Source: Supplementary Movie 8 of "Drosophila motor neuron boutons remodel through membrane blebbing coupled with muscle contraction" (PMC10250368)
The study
The authors film living, semi-dissected, non-anaesthetised third-instar Drosophila larvae at the neuromuscular junction, where motor neurons contact body-wall muscle through round swellings called boutons. They ask how neurons already connected to muscle change shape after raised activity, and what the cytoskeleton and muscle contribute. Muscles can still contract, so the preparation may move.

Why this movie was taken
It is one of several movies following neuronal membrane and F-actin together after high-potassium stimulation, which depolarises the neurons. Left panel ("Membrane"): CD4-GFP, neuronal membrane. Right panel ("F-actin"): Lifeact-Ruby, filamentous actin, same field. Both are expressed in all neurons (NSyb-Gal4) and shown in grey. Muscle is not labelled. Spinning disk confocal, 60x objective; probably maximum projections. The printed clock runs from 00:00 to 07:18, read as min:s, about 2 s per frame over 220 frames. No scale bar is visible in the frames supplied. Any arrow is an added annotation.

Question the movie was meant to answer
Does the shape of the nerve terminal change during this period, where and how fast, and how does the F-actin signal compare with the membrane signal there over time?

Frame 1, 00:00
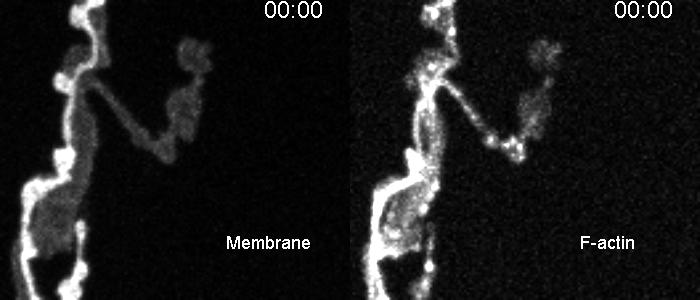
Motor axons here have already wired onto body-wall muscle, which is unlabelled and so fills the dark space around them. Each terminal is a string of boutons joined by thin neurites. In this system an arriving action potential opens calcium channels, vesicles fuse, and glutamate, the main transmitter, makes the muscle contract. High potassium has depolarised these neurons in bulk, and the experiment asks whether a mature arbor then remodels, and whether actin assembly, or pressure from contracting muscle, might drive it.

At least two kinds of process appear to run together: a thin, strongly CD4-GFP-positive one with small boutons, and a fainter one with broad swellings. They are probably different motor neurons with different driver strength or membrane density, though the frame cannot assign their types. The fainter membrane continues into a side branch, whose slender neurite bends and ends in a few boutons.

Lifeact-Ruby does not simply copy the membrane. F-actin forms puncta inside the broad boutons and is relatively enriched along the branch's neurite and at its bend, while the end boutons hold a weaker, grainy signal. Such puncta are often linked to endocytic sites or cortical patches, but that is not resolved here. One frame cannot show which boutons are new, so this arrangement serves as the baseline.

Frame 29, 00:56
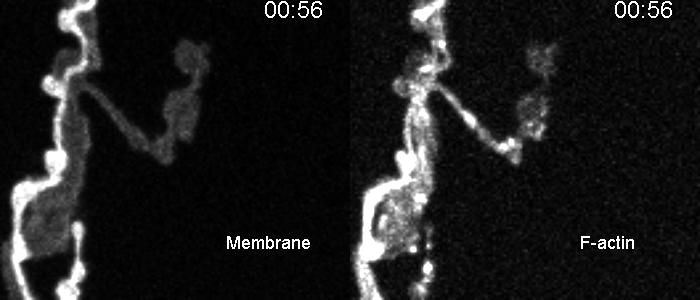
The arbor keeps its shape through this first minute while its actin turns over. In CD4-GFP, every bouton, neurite and the branch's bend can be matched to the start, and no new bouton appears. The main terminal shifts slightly away from the branch's bend, which stays almost in place. Slow movement of the underlying muscle probably causes this, not growth.

F-actin is far less settled. The strong punctum just before the branch's bend persists for about half a minute, then fades, and by 00:56 a bright patch lies midway along the neurite. Transport or local assembly and disassembly could each explain this; the frames do not show one patch travelling. In the large swelling, inner patches change within about ten seconds, while F-actin at its edge stays concentrated. The middle bouton of the branch gains puncta late on. Cycles of filament assembly and disassembly, perhaps coupled to vesicle recycling, probably underlie this, and so far they occur without visible membrane outgrowth.

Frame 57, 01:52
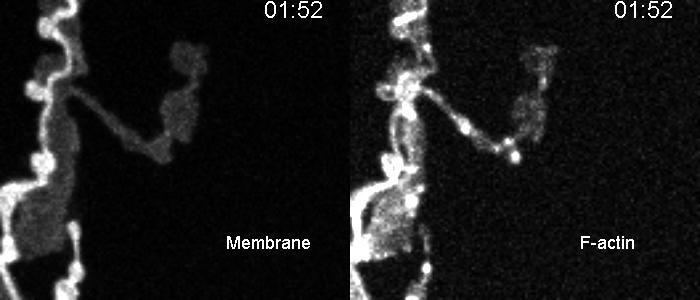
The terminal still adds no membrane, but its F-actin is now sorting into lasting and short-lived patches. The mid-neurite patch keeps its place along the branch for nearly a minute, which favours a local, continually renewed assembly over cargo in steady transport. A patch at the edge of the large swelling also persists, while those inside it come and go within seconds.

Elsewhere F-actin redistributes. Puncta at the far edge of the end bouton fade, the neck below it brightens, and the middle bouton loses its basal puncta. Late on, patches strengthen in the broad process just below the branch point and at the outer corner of the bend. CD4-GFP shows no outgrowth at either site, so actin enrichment alone does not yet predict a bouton.

The main terminal keeps shifting away from the branch, whose bend barely moves, so the neurite between them is probably being stretched slightly by slow muscle movement.

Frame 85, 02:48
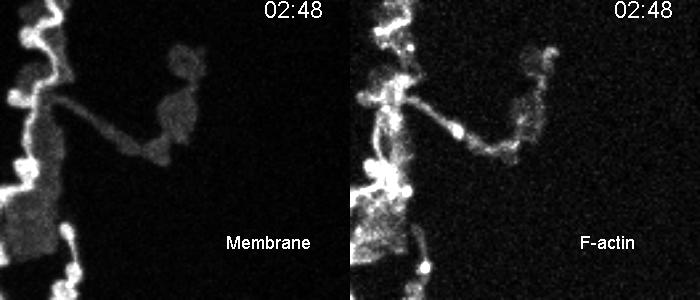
The terminal keeps its membrane shape while the cortical F-actin patches prove temporary. At the top of the large swelling, separate patches merge between about 02:00 and 02:20 into a dense F-actin wedge along its edge, which shrinks to little more than a punctum by 02:48. CD4-GFP shows no bulge there, so even strong local assembly has come and gone without outgrowth. Overlap with the neighbouring strong process could add some signal.

The patch at the bend's outer corner lasts until about 02:20, then disperses. Meanwhile F-actin builds at the outer corner of the end bouton and is still there at 02:48. Separate turnover at each site probably explains this better than one moving pool, though transport is not excluded.

The mid-neurite patch persists. The main terminal shifts further while the bend stays put, and the patch moves about half as far, as expected if it is held in a neurite being stretched, probably by the muscle beneath.

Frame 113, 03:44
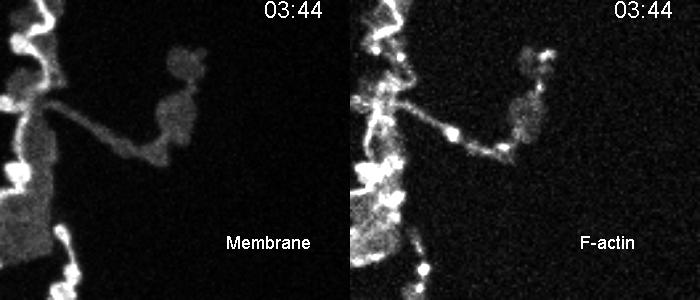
The branch still adds no bouton, but its F-actin is concentrating into a few compact sites. Between 02:58 and 03:16, small puncta bead the neurite beyond the mid-neurite patch, then fade. From 03:26 a punctum strengthens on the inner side of the bend and lasts to 03:44. Local assembly probably builds it, although short-range movement of those earlier puncta is not excluded.

The end bouton keeps F-actin at its outer corner, now for at least a minute, and a punctum holds in the neck below. CD4-GFP shows a small lobe at that corner, but it was already faintly present at 02:48, so growth is not established. The middle bouton has lost most of its distinct puncta, leaving a diffuse signal.

In the main terminal, the cluster below the branch point thins while patches strengthen along the broad process's edge and the large swelling's lower rim. Further slow drift away from the bend, probably from muscle, stretches the neurite without visibly deforming its boutons.

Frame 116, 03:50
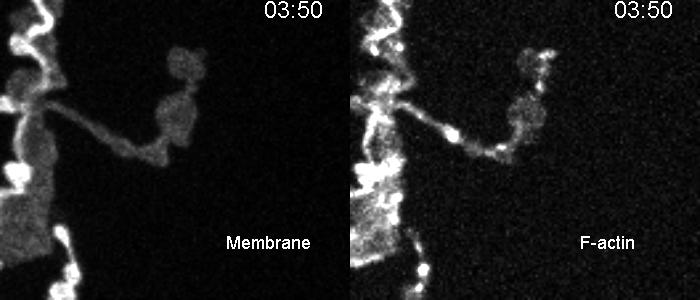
Over these six seconds the terminal holds its shape while F-actin in its smaller patches keeps turning over. CD4-GFP shows the same boutons, neck and bend, and the small lobe on the end bouton does not enlarge, so there is still no sign of outgrowth there.

The mid-neurite F-actin patch stays in place and strong, whereas the punctum on the inner side of the bend weakens somewhat but survives. In the large swelling, the patch along the edge shrinks toward a smaller punctum, the clearest loss here. F-actin remains at the end bouton's outer corner and now extends more continuously into the neck below, probably through local assembly, although a slight focus change could contribute in so thin a process.

Filaments are therefore being rearranged within seconds inside a stable membrane. The long-lived patches are probably renewed or anchored locally, but these frames cannot tell which.

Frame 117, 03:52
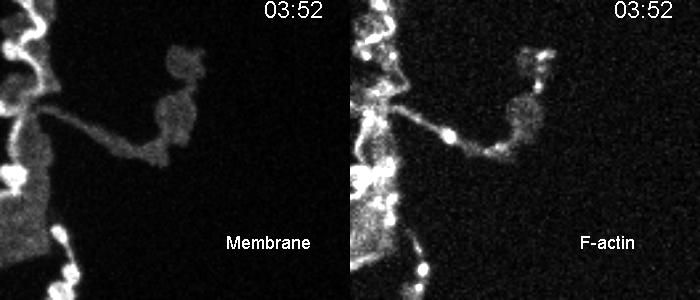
The muscle beneath the terminal has probably twitched, because the main terminal jumps away from the branch within about two seconds, a sharper step than the slow drift so far. The move is graded: boutons above and at the branch point shift by roughly a fifth of the middle bouton's width and slide toward the lower terminal, those further down shift less, and the bend and end boutons hardly move. Such uneven strain suggests local contraction rather than whole-preparation drift, though muscle is unlabelled.

The neurite between them takes up the stretch, with its mid-neurite F-actin patch moving about half as far and becoming rounder, so the patch stays held in the neurite under sudden strain. CD4-GFP shows no new bouton or bleb, so this pull alone has not yet driven outgrowth.

F-actin on the inner side of the bend becomes less compact, and the neck signal shrinks back toward a punctum, undoing its recent spread. Turnover or a small focus change could explain both.

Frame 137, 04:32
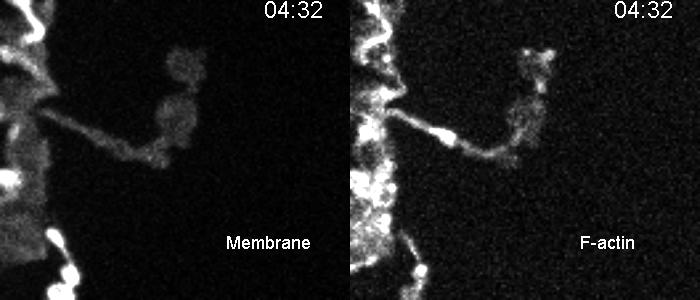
The nerve terminal still forms no new bouton in the 40 seconds after the sudden pull, while F-actin along the stretched neurite becomes more continuous. The mid-neurite patch, compact at 03:52, lengthens from about 04:06 and tapers toward the branch point. At the same time the bend's puncta disperse into a thin, unbroken line that reaches the middle bouton by 04:32. Filament assembly or alignment under tension could produce this, but cause is not shown, and the fainter, softer CD4-GFP at the end suggests some focus change.

The large swelling builds a dense edge patch by about 03:58, which then shrinks and breaks up, while patches nearer its top rearrange by 04:32. The end bouton keeps F-actin at its outer corner and gains a weaker punctum at the opposite one, yet its membrane lobe does not grow.

The main terminal keeps drifting away without springing back, so the earlier "twitch" is better read as a step in a sustained displacement, probably muscle-driven.

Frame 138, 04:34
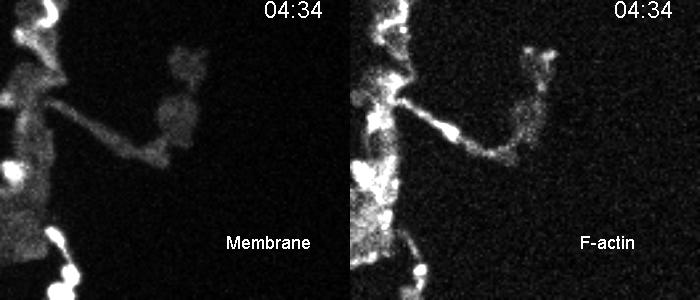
The muscle beneath the terminal has probably relaxed in part, because within about two seconds the main terminal springs back toward the branch and away from the lower boutons, reversing the direction of the 03:52 step. The move is again graded: boutons above and at the branch point shift by roughly a third of the middle bouton's width, those further down shift less, and the lowest boutons and the bend hardly move. The stretch between branch point and lower boutons therefore lengthens, by about 7%. A contraction pulling from elsewhere could look the same.

The neurite mainly swings to a steeper angle about the bend and shortens little. Its mid-neurite F-actin patch moves about half as far and keeps its tapered shape, so it still behaves as if held there. The thin F-actin line at the bend becomes grainier, within normal flicker. CD4-GFP shows no new bouton on the branch; membrane appearing at the field's edge has been carried into view.

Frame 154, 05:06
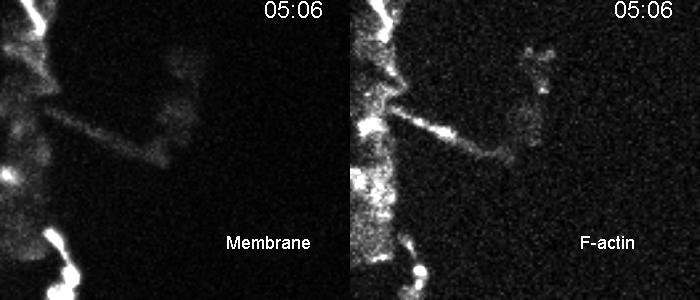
The main terminal slips partly back toward the lower boutons and away from the branch, probably as the muscle beneath re-tensions. Much of the shift occurs by 04:40, then motion slows, while the lowest boutons stay nearly fixed, so the 04:34 recoil was only partly held.

The upper arbor also sinks out of focus, which limits what can be said about its actin. CD4-GFP in the strong process falls by nearly a third between 04:34 and 05:06 and loses its outline, and the middle and end boutons fade and blur, while the lowest boutons stay strong. Such uneven loss fits a change in depth better than bleaching, and retraction is not shown.

The dense F-actin patch just above the branch point is strong at 04:40 but mostly gone by 04:56, whereas the patch just below it remains. Disassembly could explain this, but so could two structures at different depths leaving focus at different times. The mid-neurite patch gains a weaker companion toward the branch point from about 04:50; by 05:06 both are smaller and more beaded. No new bouton is visible, although small blebs would now be harder to detect.

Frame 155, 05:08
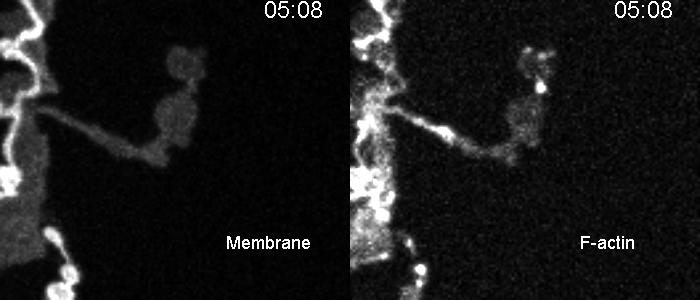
The nerve terminal has kept its boutons through the apparent fading: within two seconds CD4-GFP again outlines the middle and end boutons, their neck and the bend in their earlier arrangement. The thin, strong process also reappears as a continuous loop beside the broad one, at about twice its last signal. Membrane cannot be rebuilt this fast, so the arbor has returned to focus, through muscle moving in depth or refocusing. The fading was therefore neither retraction nor mainly bleaching. With little sideways movement, this is not another lateral muscle pull.

The branch shows no new bouton, and the end bouton's small lobe is not clearly larger. F-actin remains in the neck punctum, around the end bouton and along the neurite, where the mid-neurite patch stands out less against a more continuous signal. The dense patch below the branch point, prominent until 05:06, is no longer distinct. It vanishes exactly as the focal plane returns, so it probably lay at another depth, and neither its persistence nor its neighbour's loss was a secure sign of actin turnover.

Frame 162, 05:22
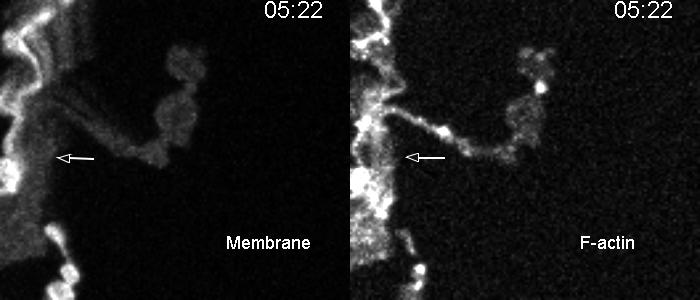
A fast contraction probably begins somewhere in the body wall at 05:22, after about twelve seconds in which the arbor barely moves. CD4-GFP catches the main terminal at several positions within one image, with repeated faint outlines reaching toward the branch by well over half the middle bouton's width. These are motion ghosts, not new processes. The displacement is again graded: it is largest above the branch point, where the neurite also swings toward a steeper angle, while the end and lower boutons stay sharp. The direction is that of the 04:34 recoil, so this part of the terminal is probably being pulled by muscle contracting elsewhere, rather than shortening over muscle that contracts directly beneath it.

Lifeact-Ruby remains sharp in the resting position, so the two channels were probably captured at slightly different moments, and their mismatch here says nothing about actin. The authors' arrow, present since 05:14, marks the edge of the broad process below the branch point. Its slight convexity was already there at 05:08, and the fuzzy membrane at 05:22 cannot establish a bouton. F-actin shows no distinct new patch there. The mid-neurite patch becomes more compact, while the neck punctum persists.

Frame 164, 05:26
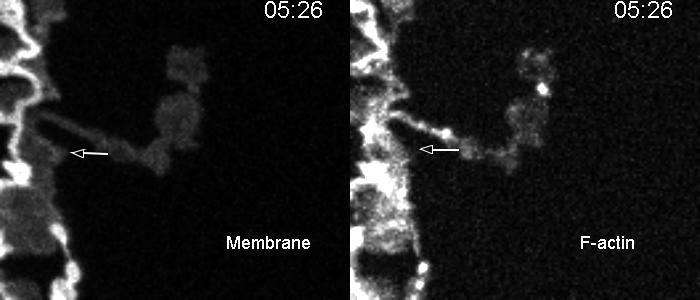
The terminal may now be starting a new bouton, as the pull that began at 05:22 proves brief. By 05:24 the main terminal has lurched toward the branch, by about a third of the middle bouton's width at the branch point and nearly half just below it, and the strong thin process has straightened slightly. By 05:26 it has largely slid back. The bend, end and lowest boutons shift much less.

During this recoil, CD4-GFP at the arrow changes from a gently convex edge to a small pointed lobe, about a third as wide as the middle bouton. It stands out from the broad process beside it, so simple displacement explains it poorly, although tilt or refocusing could still expose existing membrane. The middle bouton's outline is also about a fifth larger, which could mean brief distension or the same tilt. Lifeact-Ruby in the lobe is only faint and grainy, far weaker than in the dense patches just below. In other cells, pressure-driven blebs are at first devoid of F-actin (PMC3989058). Stretching or squeezing of the terminal could raise pressure here, but that is a guess, and the channels may be slightly offset in time.

The mid-neurite patch and neck punctum persist.

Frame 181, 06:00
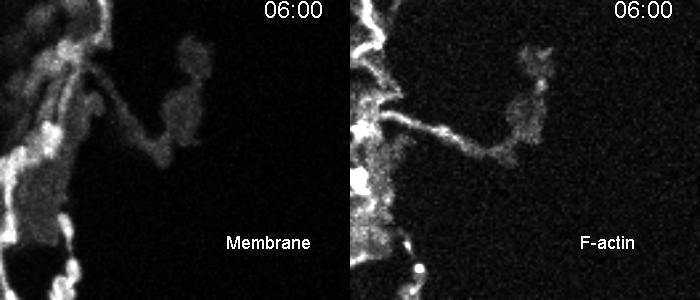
The nerve terminal has almost certainly formed a new bouton, apparently by budding from mature membrane. Between 05:26 and 05:36, CD4-GFP shows the small pointed lobe enlarge by more than a third into a two-lobed swelling about half the middle bouton's width, set off by a notch, while the main terminal lies still. It then grows only slowly, and at 05:58 its upper lobe hooks outward. This makes refocusing or tilt much less likely. By 05:34 a thin spike, probably a filopodium, also projects from the base of the middle bouton, and it persists.

F-actin lags. Relative to membrane, Lifeact-Ruby in the swelling is about half that of the middle bouton until about 05:44, and a weak, grainy signal brings it to roughly three-quarters by 05:54. That order fits a pressure-driven bleb better than actin-pushed outgrowth, but pressure was not measured. The neck punctum between middle and end boutons starts to weaken.

At 06:00 a stronger contraction, probably elsewhere in the body wall, pulls the terminal: the branch point swings about one and a half bouton widths while the lowest boutons barely move, so the stretch between them lengthens by roughly 30% and the strong thin process straightens. The bouton travels along, still attached. Lifeact-Ruby still shows the resting position, so the channels cannot be compared here.

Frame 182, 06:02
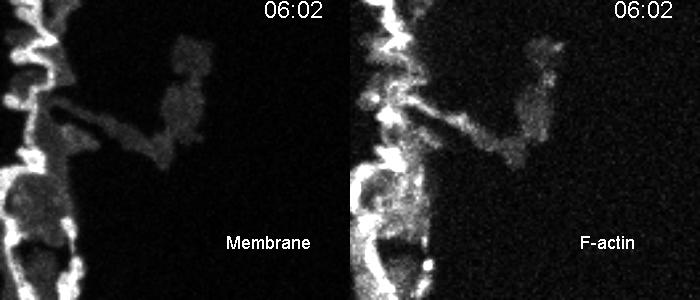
The pull on the terminal eases, probably as the distant contraction relaxes: the main terminal slides back toward the lower boutons, with CD4-GFP recovering about two-thirds of the excursion seen at 06:00, while the end boutons and bend hardly move. The strong thin process, pulled straighter at 06:00, folds again into tight zigzags, so these axons seem to carry slack that lets them be stretched without breaking.

The new bouton survives this fast whiplash, still attached and broad-based. CD4-GFP shows it projecting farther, almost a middle-bouton width, and tapering to a point toward the bend. The pull may have been accompanied by more membrane outflow, but tilt or residual motion could also lengthen it, so growth needs a still frame.

The two channels now roughly agree in position. Lifeact-Ruby forms a clearer streak along the bouton toward its tip, although still weaker than the neighbouring patches, which suggests F-actin filling after expansion. The mid-neurite patch moves with its neurite, as before.

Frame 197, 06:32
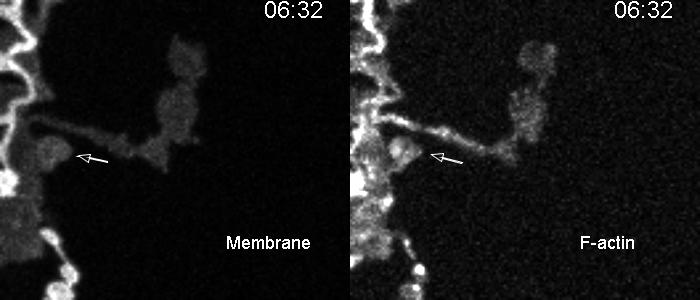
The new bouton has rounded up and is now filling with F-actin. By 06:08 the pull has ended, since the main terminal is back near its earlier position and stays there, which gives the still view needed. CD4-GFP shows the pointed tip drawn back into a globular swelling about four-fifths as wide as the middle bouton, larger than the roughly half-width bud before the strong pull. Most of this growth therefore fell around that pull, because its outline then increases only by about a tenth to 06:32. Fine spikes, probably filopodia, also project from the neurite, the bend and the end bouton from about 06:04 to 06:12.

F-actin catches up afterward. Lifeact-Ruby is modest with one punctum at 06:08, then strengthens by about 40% and, relative to membrane, reaches the middle bouton's level by about 06:26, with a bright patch nearer the parent process. In blebs of other cells, expansion stops after about 10-30 s and a cortex reforms inside, which usually then pulls the bleb back over one to two minutes (PMC4632591). Here the tip retracts but the bouton does not. Meanwhile the F-actin punctum in the neck of the end bouton fades almost completely by 06:26, while that neck keeps its width.

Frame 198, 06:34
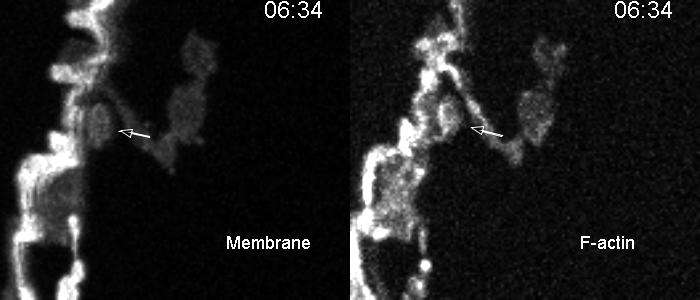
Another strong contraction, probably elsewhere in the body wall, pulls the terminal, and the new bouton is carried along with it. The branch point swings nearly two middle-bouton widths toward the branch within two seconds and the new bouton nearly one and a half, while the bend and lowest boutons move little. The branch's neurite tilts steeply. The stretch between branch point and lower boutons lengthens by about a sixth and the strong thin process straightens out its zigzags, as at 06:00, so this part of the arbor is being stretched and its slack is taken up.

CD4-GFP now shows the bouton narrower across and longer along the terminal, so it may be squeezed or sheared. Repeated outlines in the neighbouring process show motion during the exposure, so neither this shape nor its hollow look is reliable, and further growth cannot be judged.

Lifeact-Ruby also shows the displaced terminal this time, slightly farther along than the membrane. F-actin remains concentrated in the bouton as a bright patch, stronger than in the middle bouton, so its recent filling survives the strain. Whether F-actin stiffens the bouton is untested here.

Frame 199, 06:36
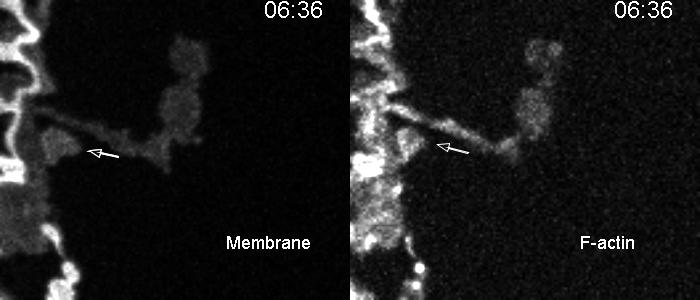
The pull eases almost at once. Within two seconds the branch point slides back by more than one and a half middle-bouton widths, recovering most of its 06:34 excursion, and the new bouton returns by about one width. The branch's bend hardly moves, its neurite swings back to a shallow angle, and the strong thin process folds into zigzags again.

The new bouton is still attached but has changed shape. CD4-GFP shows it broad-based and tapering toward the bend, nearly as wide as the middle bouton, where it was globular at 06:32 and narrow and elongated at 06:34. Its hollow look is gone, so that was probably motion. Its outline is about a tenth larger than at 06:32. A similar point appeared during the 06:02 recoil and then rounded up, so drag during the recoil could have drawn it out, but new membrane is equally possible and needs a still view.

The channels now agree in position. Lifeact-Ruby is concentrated around much of the bouton's edge, with a dimmer middle, suggesting a cortical F-actin layer. If so, it has not made the bouton rigid.

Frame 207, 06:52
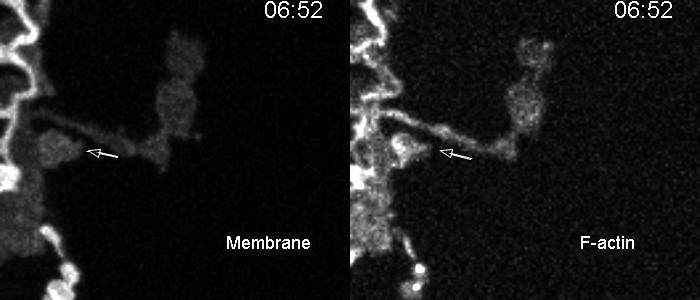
The new bouton keeps its tapered shape while the terminal is quiet, so the change around the 06:34 pull lasts. CD4-GFP shows a broad base and a tip toward the bend for the whole 16 seconds, and its outline grows by about another 15%, mostly by 06:44. Growth therefore continues slowly between pulls, although a changed tilt could account for part of it.

The branch changes too. Between 06:36 and 06:40 the neck joining the middle and end boutons widens about two and a half times, so they nearly merge into one column, and the middle bouton becomes narrower. The neck stays wide to 06:52. Cytoplasm may be shifting between boutons; rotation of the branch could mimic some of this. The neck had lost its F-actin punctum about ten seconds earlier, and a lost actin constriction is a tempting explanation, but in the first minute the neck carried as little F-actin without widening.

F-actin in the new bouton remains strongest on its parent side, while the tip stays weak until Lifeact-Ruby extends into it at 06:52, a change still within flicker. The cortical rim becomes less even, so a complete shell is doubtful. The F-actin patch at the large swelling's upper corner fades by 06:44, while the mid-neurite patch persists.

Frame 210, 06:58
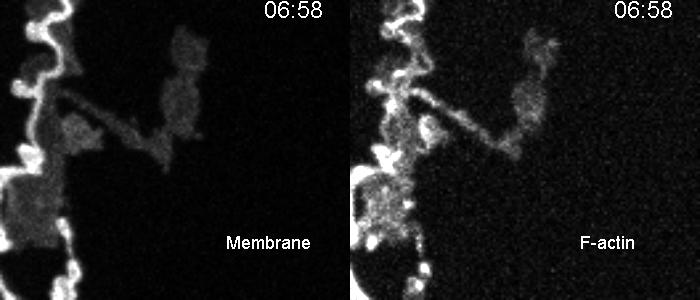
Another contraction, probably elsewhere in the body wall, stretches the terminal and, unlike the 06:34 pull, is slow to let go. By 06:54 the branch point has swung about one and a third middle-bouton widths toward the branch, while the bend and lowest boutons move far less; only a third to a half of this is undone by 06:58. The stretch between branch point and lower boutons lengthens by about a quarter. The neurite stays steep, and the strong thin process is pulled almost straight at 06:54 and regains only shallow bends by 06:58.

The new bouton rides along, still attached. CD4-GFP shows its tip becoming blunter and somewhat angular, with no clear gain in size, so its taper still yields to strain. Unlike the earlier steps around pulls, this one has not visibly enlarged it so far, though the terminal is not yet at rest. The neck between the middle and end boutons stays wide.

Lifeact-Ruby is smeared by motion at 06:54, so F-actin cannot be judged there. By 06:56 to 06:58 it is again strongest on the bouton's parent side and weaker at the tip, and the mid-neurite patch survives, so both distributions persist through the pull.

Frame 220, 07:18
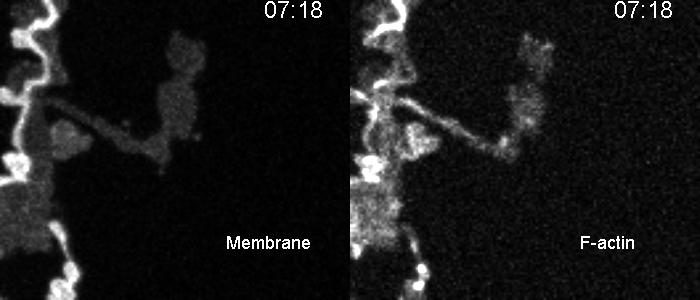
The pull relaxes slowly, and the new bouton comes through it no larger. The branch point slides back by roughly two-fifths of a middle-bouton width, mostly by 07:04, then barely moves, while the bend shifts little. With the terminal quiet, CD4-GFP shows the bouton still attached, about as long as the middle bouton is wide, with a blunt tip. Not every pull therefore enlarges it. The widened neck between the middle and end boutons persists, and fine, knob-tipped spikes, probably filopodia, remain on the middle bouton, neurite and bend. Elsewhere at this synapse, filopodia and rapidly budding boutons are two separate responses to raised potassium (PMC6709223).

F-actin now spreads through the bouton. Lifeact-Ruby, a compact parent-side patch until about 07:04, loosens from 07:08 and extends along the edges and into the tip, where it persists to 07:18. Local assembly or redistribution would both fit, and this probably builds a cortex, although stabilisation is untested. The mid-neurite patch blends into a more continuous line.

By the movie's end, one bouton has budded within about 10 to 12 seconds, grown further, mostly around pulls, and lasted nearly two minutes, with F-actin lagging behind membrane. This favours pressure-driven blebbing over actin-pushed outgrowth, but neither force was measured.

